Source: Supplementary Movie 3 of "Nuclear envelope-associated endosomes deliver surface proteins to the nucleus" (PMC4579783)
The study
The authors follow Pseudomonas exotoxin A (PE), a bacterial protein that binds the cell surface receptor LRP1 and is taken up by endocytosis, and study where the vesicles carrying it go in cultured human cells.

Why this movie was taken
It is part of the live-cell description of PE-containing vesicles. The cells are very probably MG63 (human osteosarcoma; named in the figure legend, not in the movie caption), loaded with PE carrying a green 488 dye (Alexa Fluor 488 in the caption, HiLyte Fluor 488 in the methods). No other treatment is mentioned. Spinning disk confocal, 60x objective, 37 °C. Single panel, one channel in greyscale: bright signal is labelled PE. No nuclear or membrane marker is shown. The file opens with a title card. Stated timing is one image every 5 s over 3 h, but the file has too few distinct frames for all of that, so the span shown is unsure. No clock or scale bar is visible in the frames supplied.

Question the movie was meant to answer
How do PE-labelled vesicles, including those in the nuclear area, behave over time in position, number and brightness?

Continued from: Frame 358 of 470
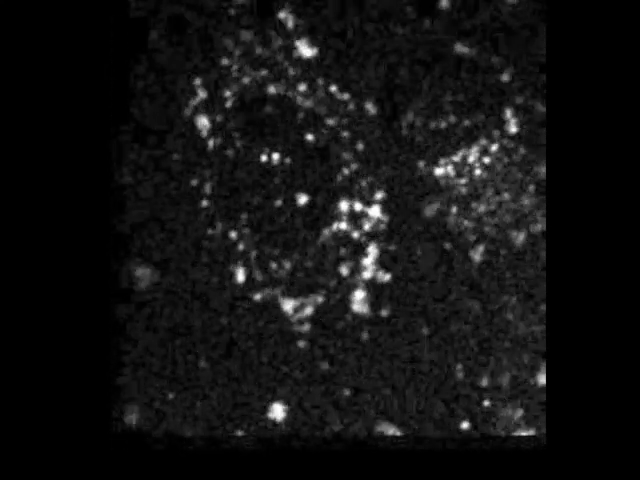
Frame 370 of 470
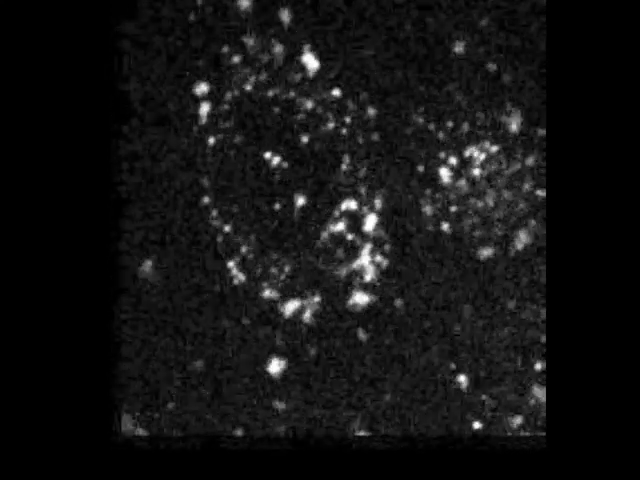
The PE endosomes over the nuclear area keep drawing together without a clear loss. The two bright spots of the upper group close until they touch, with the dim companion at one end, making a short chain of three still distinct vesicles. The central body and its satellite persist. At the nuclear edge, the loose ring coarsens as several small spots give way to a bright, elongated body and a short arc. These are new candidate fusions, but similar gatherings here have reopened.

Below the nucleus, the broad body opens into a U and divides into a compact, bright part and a dimmer, curved one, which stay apart before touching again at the end. The unequal brightness suggests two docked endosomes with different PE loads, though fission could also give this. The rounded body beside it remains separate from the chain above.

The outer endosome barely moves at first, then accelerates back toward the nucleus, probably as dynein regains control: another reversal of its bidirectional transport.

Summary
These cells had already sorted PE into many endosomes when they first appeared (frame 101). Endosomes over the probable nucleus stayed mostly confined, while those in the surrounding cytoplasm stretched, clustered, separated and travelled, probably on microtubules. The central group tightened around frame 126, loosened by 160, and repeated this cycle by 171 and 217-235. Cytoplasmic bodies joined and parted repeatedly (171-358). An outer body ran inward and came apart; its leading part stayed near the nucleus while its trailing part moved out (193-217), then ran in (228-241). A later one ran in, out and in again (328-370).

The number of spots over the inner nucleus holds at about 20-23 until about frame 185, eases to about 17 by 235-265, then falls to about 11 by 308 and 6 by 358-370. The small, dim spots are mostly lost. Images of cells occupy only frames 101-370; the file is black afterwards. At one image every 5 s they span about 22 minutes, but the real interval is uncertain.

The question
The movie answers it partly. For position, nuclear-area endosomes mostly move locally, whereas cytoplasmic ones travel farther (108-126, 228-241, 350-370). For number, the nuclear-area count falls three- to fourfold, mostly after 265, in the direction the title card claims. For brightness, survivors do not gain the lost PE overall: signal above background over the inner nucleus halves, while it falls by about a quarter over the whole cell and hardly changes in the neighbouring cell. Fusion conserves cargo, so it cannot explain the whole loss. It probably contributes: two pairs become lasting single spots with most of their summed signal kept (272-280, 331-336), and a third rounds up for good (185-203). The rest must dim, leave or pass out of focus. Attachment to the envelope and entry into the nucleus are not shown.

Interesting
1. Many contacts reverse (126-160, 217-235, 330-358), while a few become single for good (199-203, 278-280, 335 onward). The authors' later review also describes paired endosomes that hover and then merge within a minute (PMC6721735). I am confident about the contacts and fairly confident about the last two mergers, but not about content mixing. Loading two PE pools with different dyes, at higher resolution and in 3D, would test it.

2. As the nuclear spots disappear, the dark oval becomes larger and its rim sharper (compare 101-110 with 355-370), as if the focal plane had moved toward the middle of the nucleus. In the authors' lamin-stained z-stack, PE spots lie over the lower and upper nuclear surfaces and almost none are seen in the mid-plane. Focus drift or a change in nuclear shape is therefore a serious alternative. Steady discharge of PE, which the review infers from docked endosomes losing signal over tens of minutes (PMC6721735), is another. My confidence that fusion is not the whole cause is moderate, since bright bodies are clipped in display. Z-stacks over time with an envelope marker, integrated PE per spot, and a block of endosome fusion would separate these.

3. Large bodies gather on one side of the nucleus, while outer bodies switch direction (193-241, 350-370). This side may lie near the centrosome, with dynein and kinesin competing. I am confident about the reversals, but the centrosome is a guess. Label microtubules and centrosome, then inhibit dynein or depolymerise microtubules.

